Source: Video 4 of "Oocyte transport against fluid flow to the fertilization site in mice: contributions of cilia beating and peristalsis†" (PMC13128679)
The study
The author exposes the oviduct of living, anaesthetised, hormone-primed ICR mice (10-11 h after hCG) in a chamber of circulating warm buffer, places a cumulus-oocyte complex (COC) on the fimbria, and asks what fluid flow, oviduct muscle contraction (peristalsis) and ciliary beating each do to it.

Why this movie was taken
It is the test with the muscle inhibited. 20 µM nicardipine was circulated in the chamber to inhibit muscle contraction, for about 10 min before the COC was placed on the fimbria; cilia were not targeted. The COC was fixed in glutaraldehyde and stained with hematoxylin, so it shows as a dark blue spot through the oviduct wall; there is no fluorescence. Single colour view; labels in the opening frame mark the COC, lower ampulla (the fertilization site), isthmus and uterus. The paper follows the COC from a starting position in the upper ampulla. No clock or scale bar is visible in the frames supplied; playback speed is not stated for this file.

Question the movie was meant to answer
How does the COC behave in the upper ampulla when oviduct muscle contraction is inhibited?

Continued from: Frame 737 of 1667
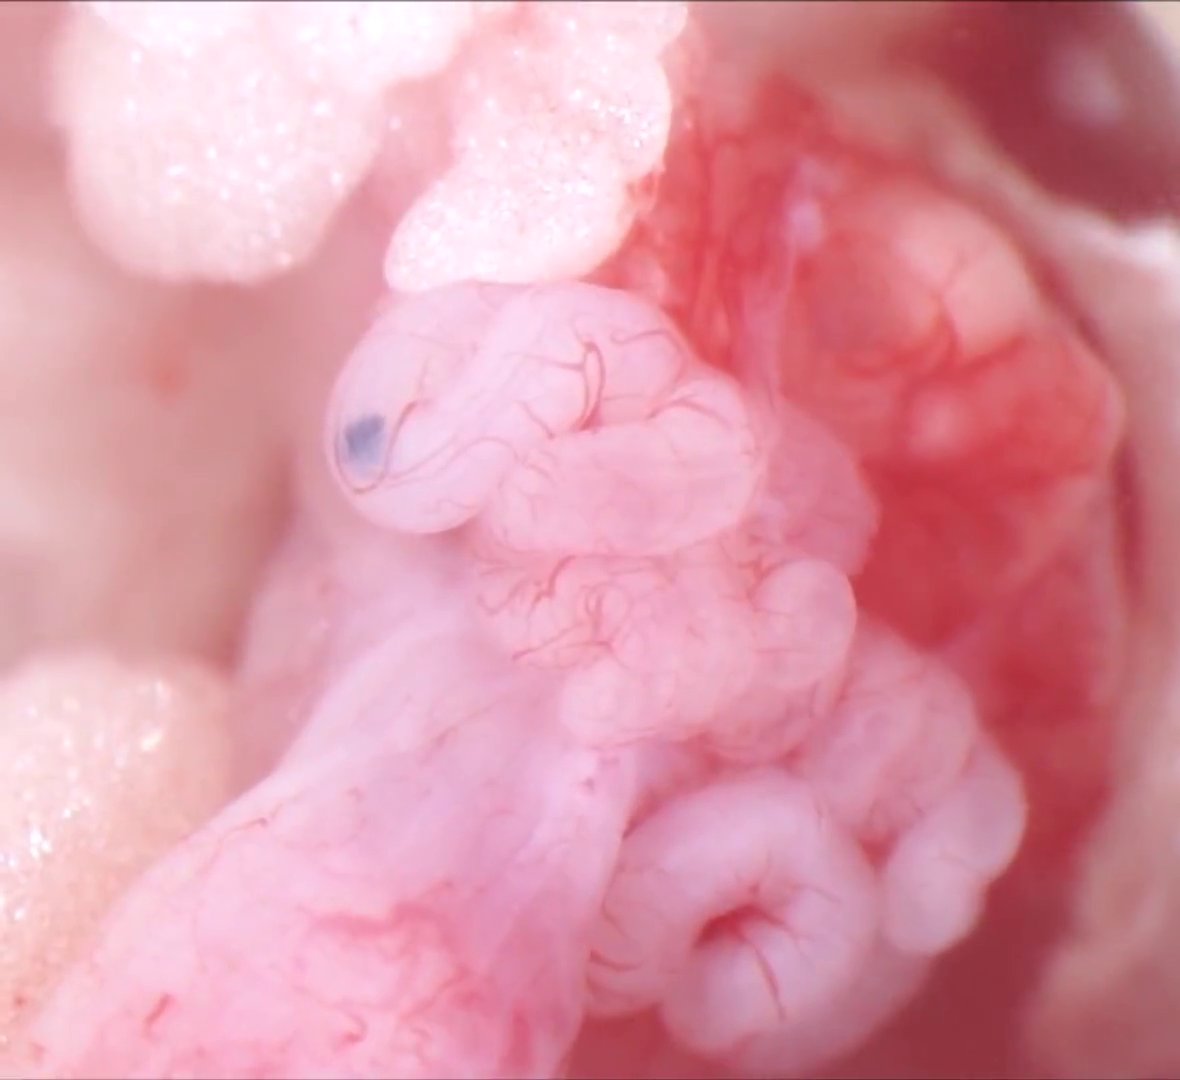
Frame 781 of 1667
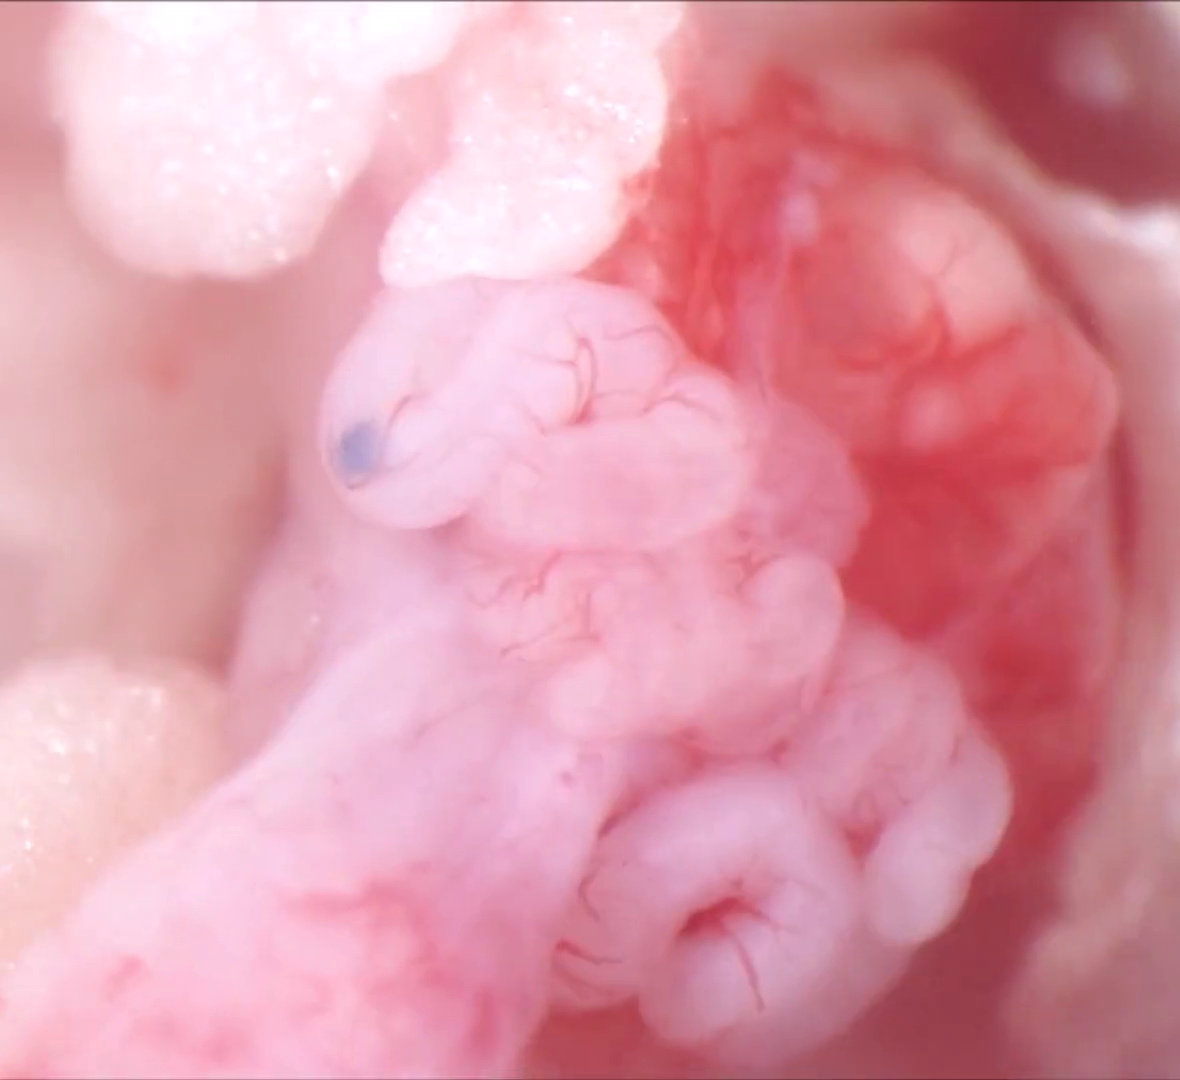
The COC continues its slow passage and now reaches the far end of the upper ampullary bend, still with no visible contraction of the wall. Allowing for the loop's own shift, it has moved about a fifth to a quarter of its diameter away from the small vessel fork. Its leading edge now meets the vessel curving round the loop's end, which it had only approached before.

The tract is displaced twice here, briefly near the start and more strongly at the end, most likely by breathing. The COC rides with its loop each time, and between these shifts it gains a little ground along the wall. That again suits a continuous drive, probably cilia pulling on the cumulus or moving fluid past it, though so small a step cannot exclude some help from shaking.

The isthmic coils move further than the ampulla in the last lurch but keep their calibre, so they are being tilted passively rather than contracting. The COC's smoother, paler look is partly defocus during this lurch, so it does not show that the COC has changed shape.

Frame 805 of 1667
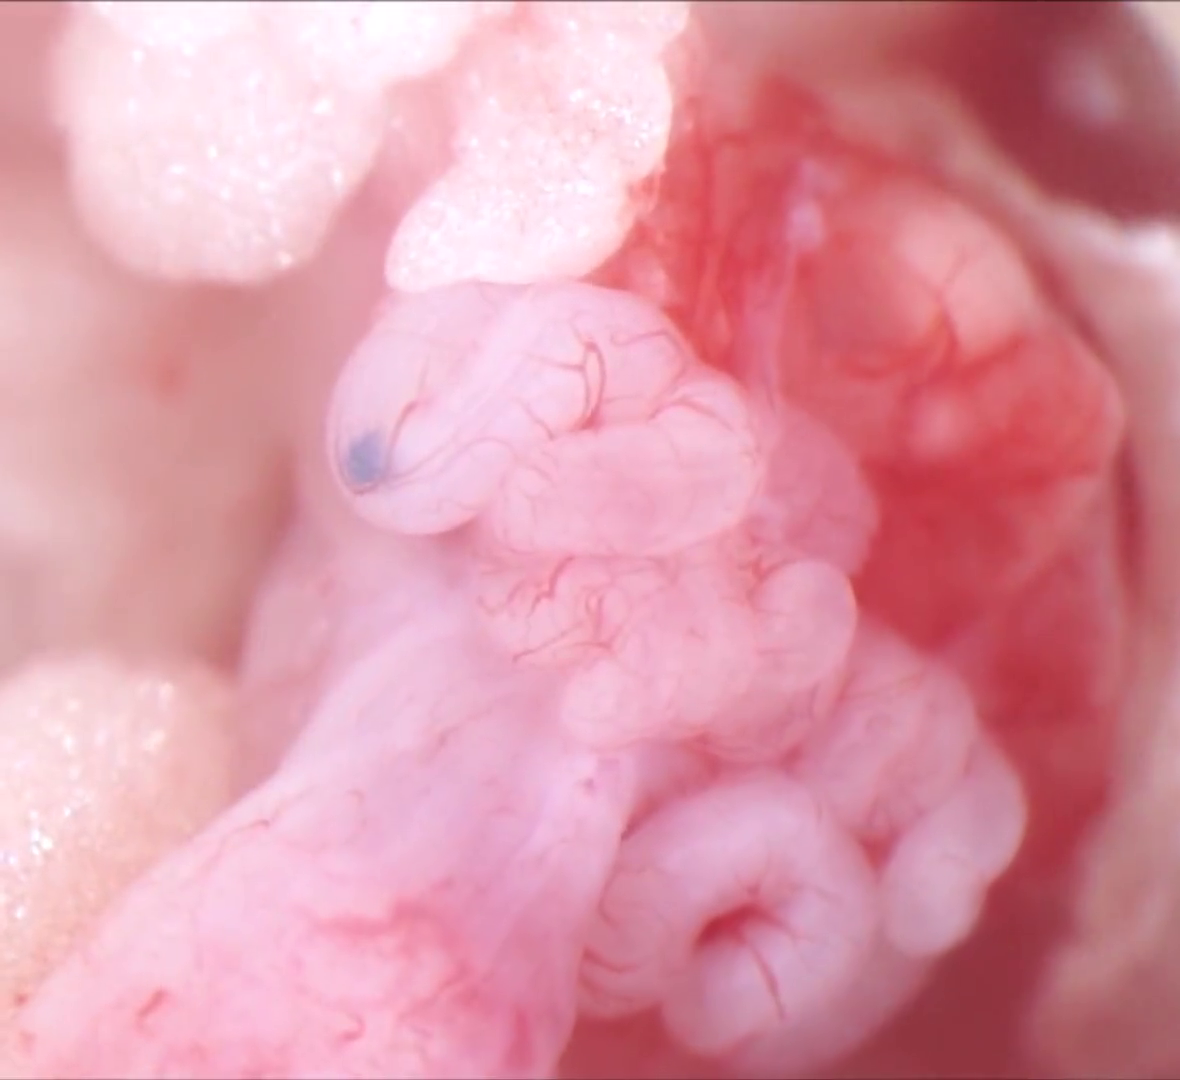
The COC makes little further progress at the end of the upper ampullary bend, while the tract settles after the last breathing lurch. Once the loop's own return is allowed for, the COC has gained only about a tenth of its diameter, near the limit of what can be judged. Its leading edge now just overlaps the vessel curving round the loop's end. The uterus and isthmic coils swing back early and then stay nearly still, with the isthmus moving further than the ampulla but keeping its calibre. This supports the earlier reading of passive tilting, with no sign of muscle contraction.

With the wall back in focus, the COC's leading part looks darker than the part behind it, so the paler leading zone noted earlier has gone. Probably that part now lies closer to the wall or clear of a mucosal fold. Such a small step neither strengthens nor weakens the case for a ciliary drive.

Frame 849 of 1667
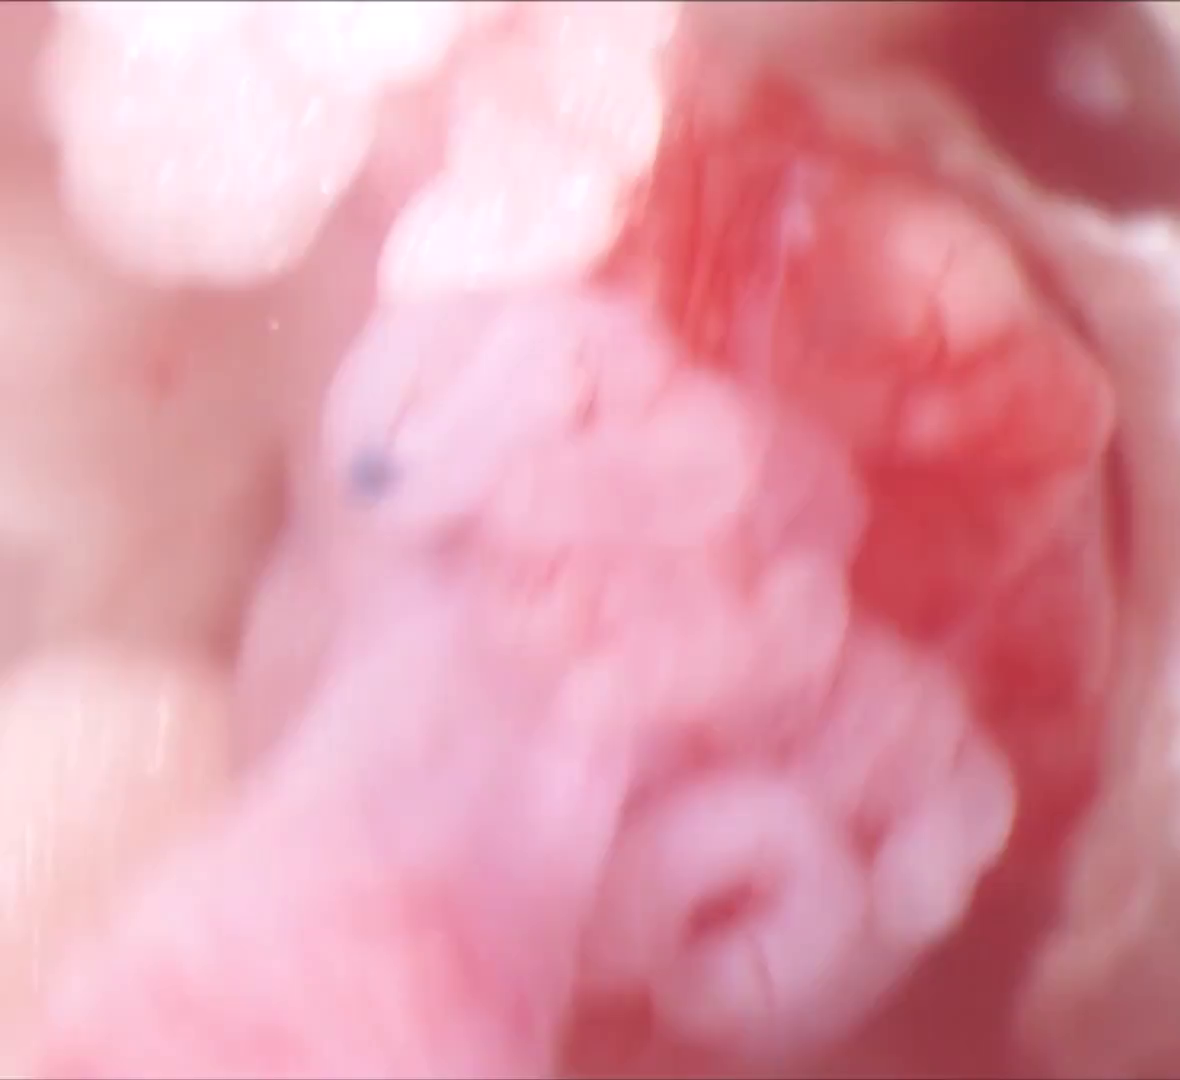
The COC keeps moving and now starts to round the end of the upper ampullary bend, still without visible help from the muscle. Measured against the wall, it has gained a quarter to a third of its diameter, and its leading part now lies across the vessel that curves round the loop's end, where before it only overlapped the edge.

About half of this gain appears across a brief early lurch, after which the wall returns but the COC stays further on. The rest builds up gradually while the tract is nearly still, before a stronger lurch at the end. Breathing therefore seems to help the COC along, while the steady creep in between points to a continuous drive, probably ciliary traction or cilia-driven currents at the wall.

The final lurch shifts uterus, fat and oviduct together, so it fits breathing rather than peristalsis. The isthmic coils and ampullary loops keep their calibre throughout. Defocus during that lurch makes the COC look smaller and rounder, so this is no evidence of rolling or compression.

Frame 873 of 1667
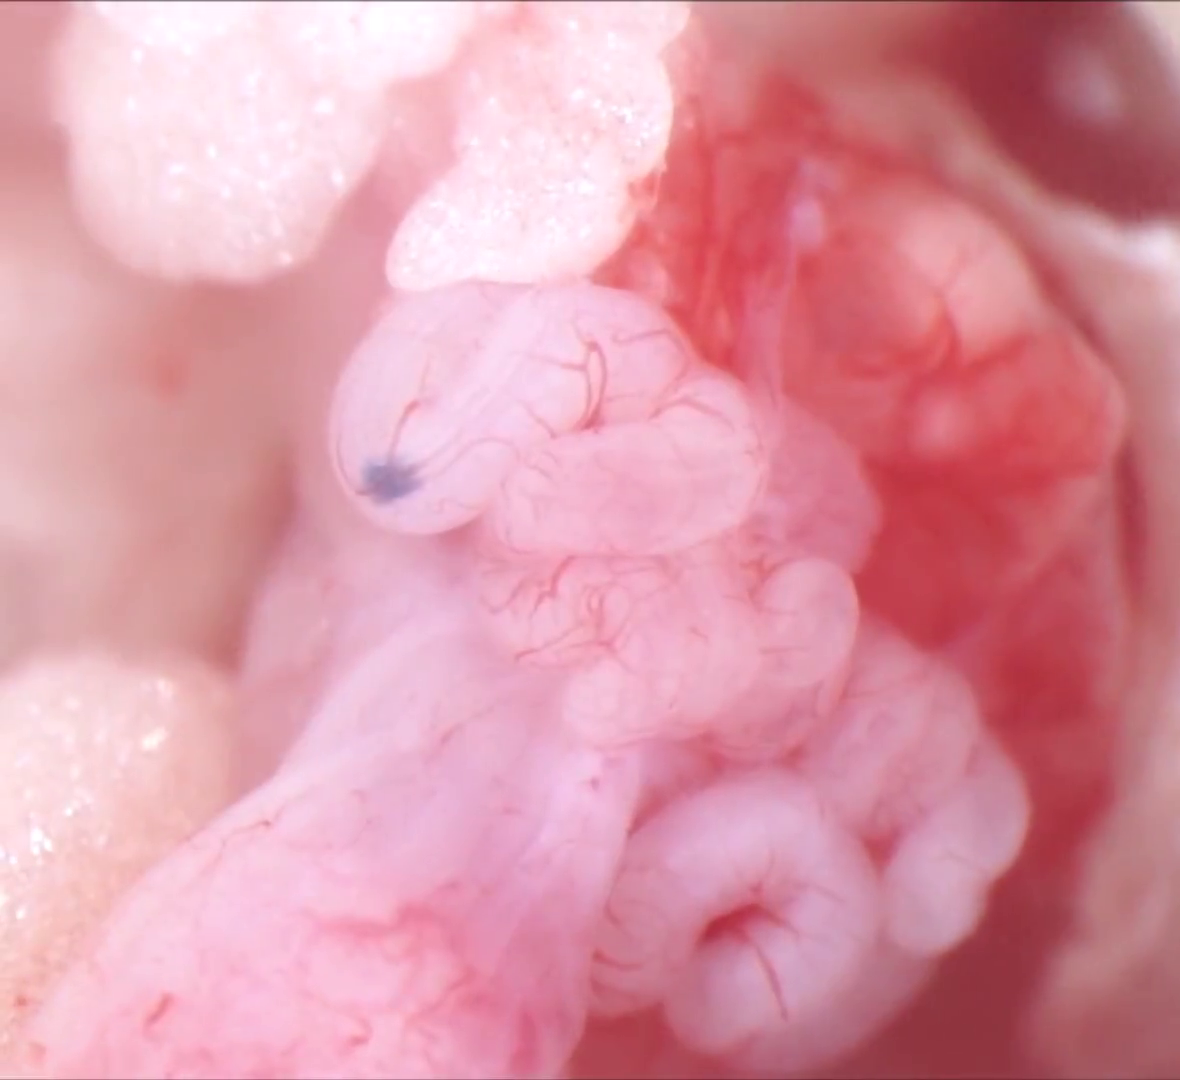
The COC picks up pace as it rounds the end of the upper ampullary bend, again with no visible contraction behind it. Allowing for the loop's own return after the breathing lurch, it has gained about a quarter of its diameter in a short interval, roughly twice the rate of the earlier creep. It lies across the vessel curving round the loop's end, and its leading side has started to turn away from the outer wall, toward the next stretch of the loop.

The tract swings back almost at once and then stays nearly still, and most of the COC's drift comes in that quiet stretch. This suits a continuous drive, probably ciliary traction or cilia-driven currents at the wall.

Back in focus, the COC is again broad, elongated and ragged at its edge, which confirms that its small, round look during the lurch was only blur. The isthmic coils return further than the ampulla but keep their calibre, so the muscle still appears inhibited.

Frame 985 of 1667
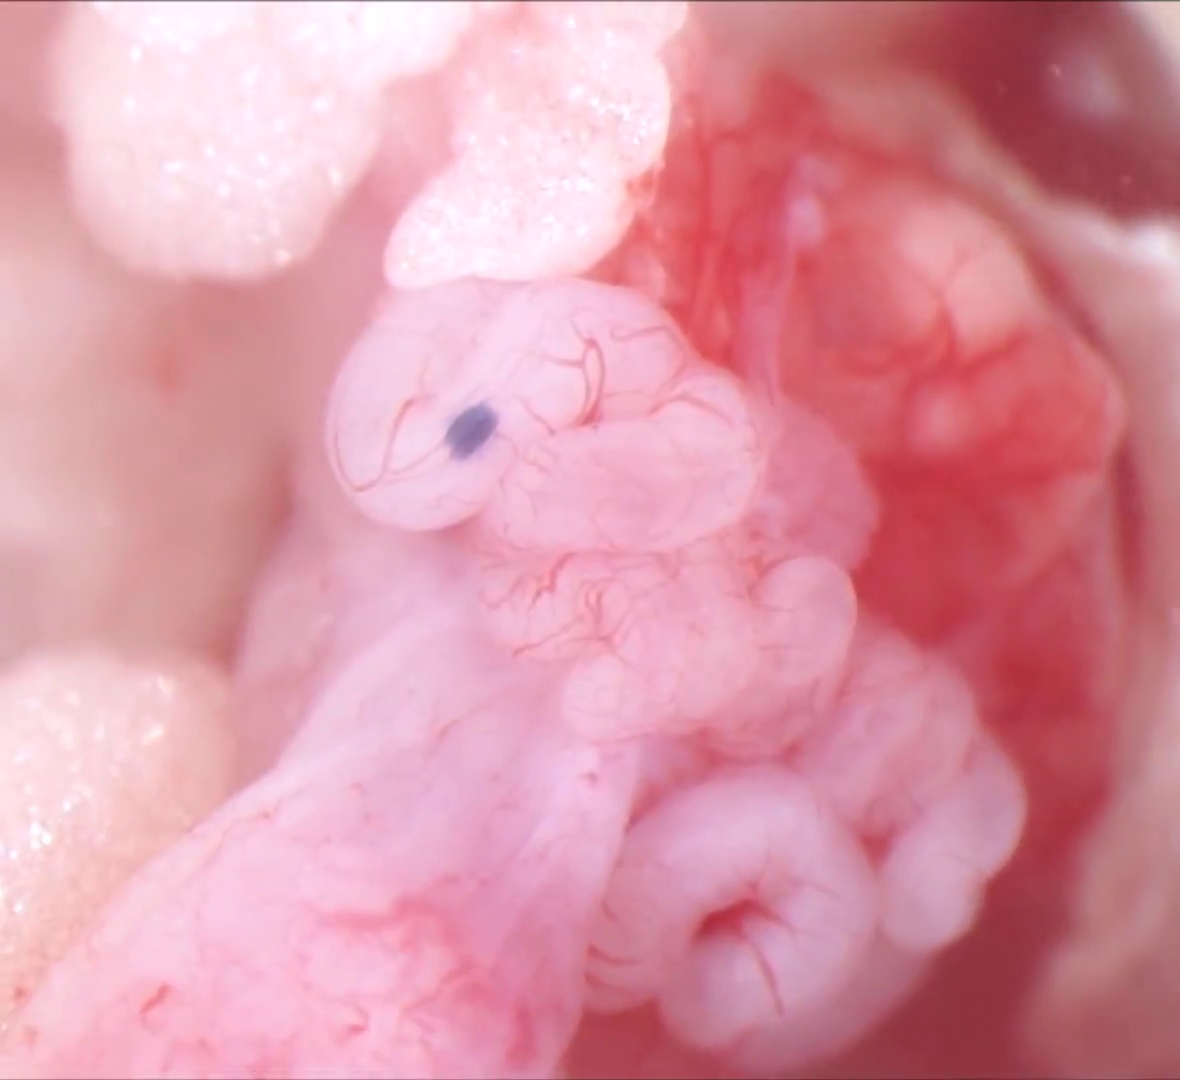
The COC has rounded the upper ampullary bend and now travels much faster into the next stretch of the loop, still without a visible squeeze from the muscle. Measured against the wall vessels, it has moved about two of its own diameters, nearly two diameters per 100 frames, and has left the vessel at the loop's end clear behind it. Friction probably fell once the COC escaped the folds at the bend, or it met a better-aligned field of cilia.

Three breathing lurches cross this interval. The COC gains ground at each of them and about as much again in the quiet stretches between, without slipping back. That sustained advance while the tract is still is the strongest sign so far of a continuous drive, by ciliary traction or cilia-driven currents at the wall.

The COC has become a compact, darker oval slanted along its path, so it has probably turned and moved clear of overlying folds. No constriction follows it, and the ampulla and isthmus keep their calibre.

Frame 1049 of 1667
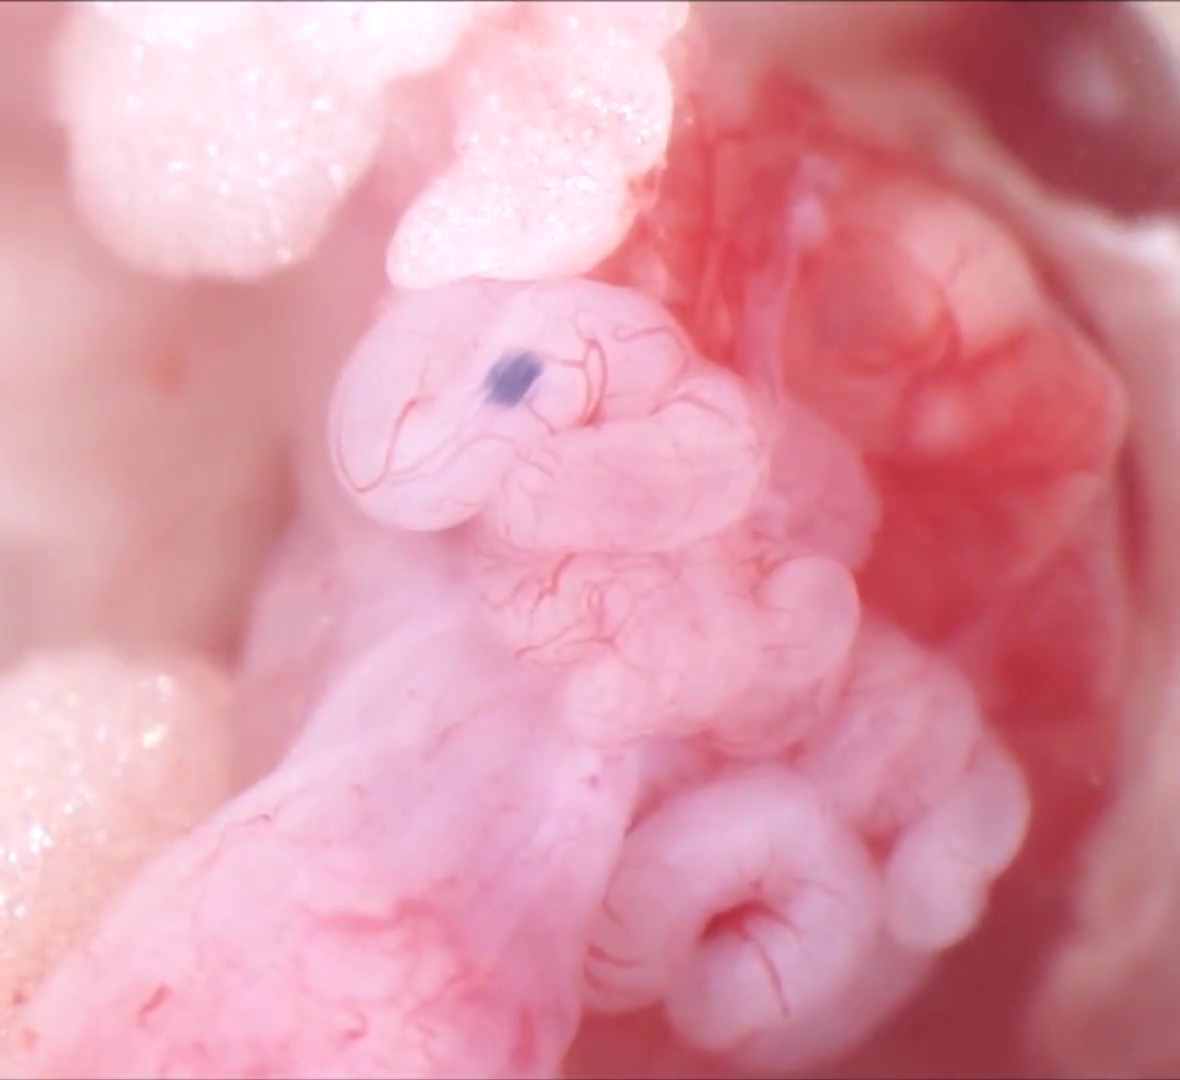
The COC keeps up its faster passage beyond the upper ampullary bend, still with no contraction of the wall behind it. Measured against the wall vessels, it has moved about one and a third of its own diameters, its quickest pace yet, and now lies close to the thick curved vessel on the next stretch of the loop. The quicker pace has therefore lasted, which fits easier passage after the bend better than a single push.

Two breathing lurches cross this interval, and the COC gains about as much in the quiet stretches as across the lurches. Breathing may speed it briefly, but it also moves quickly while the tract is nearly still, so a continuous drive remains likely, by ciliary traction or cilia-driven currents at the wall.

Pale slanting streaks now cross the COC along its path, probably lengthwise mucosal folds lying between it and the wall. The isthmic coils shift with the breath and return with unchanged calibre, so the muscle still appears inhibited.

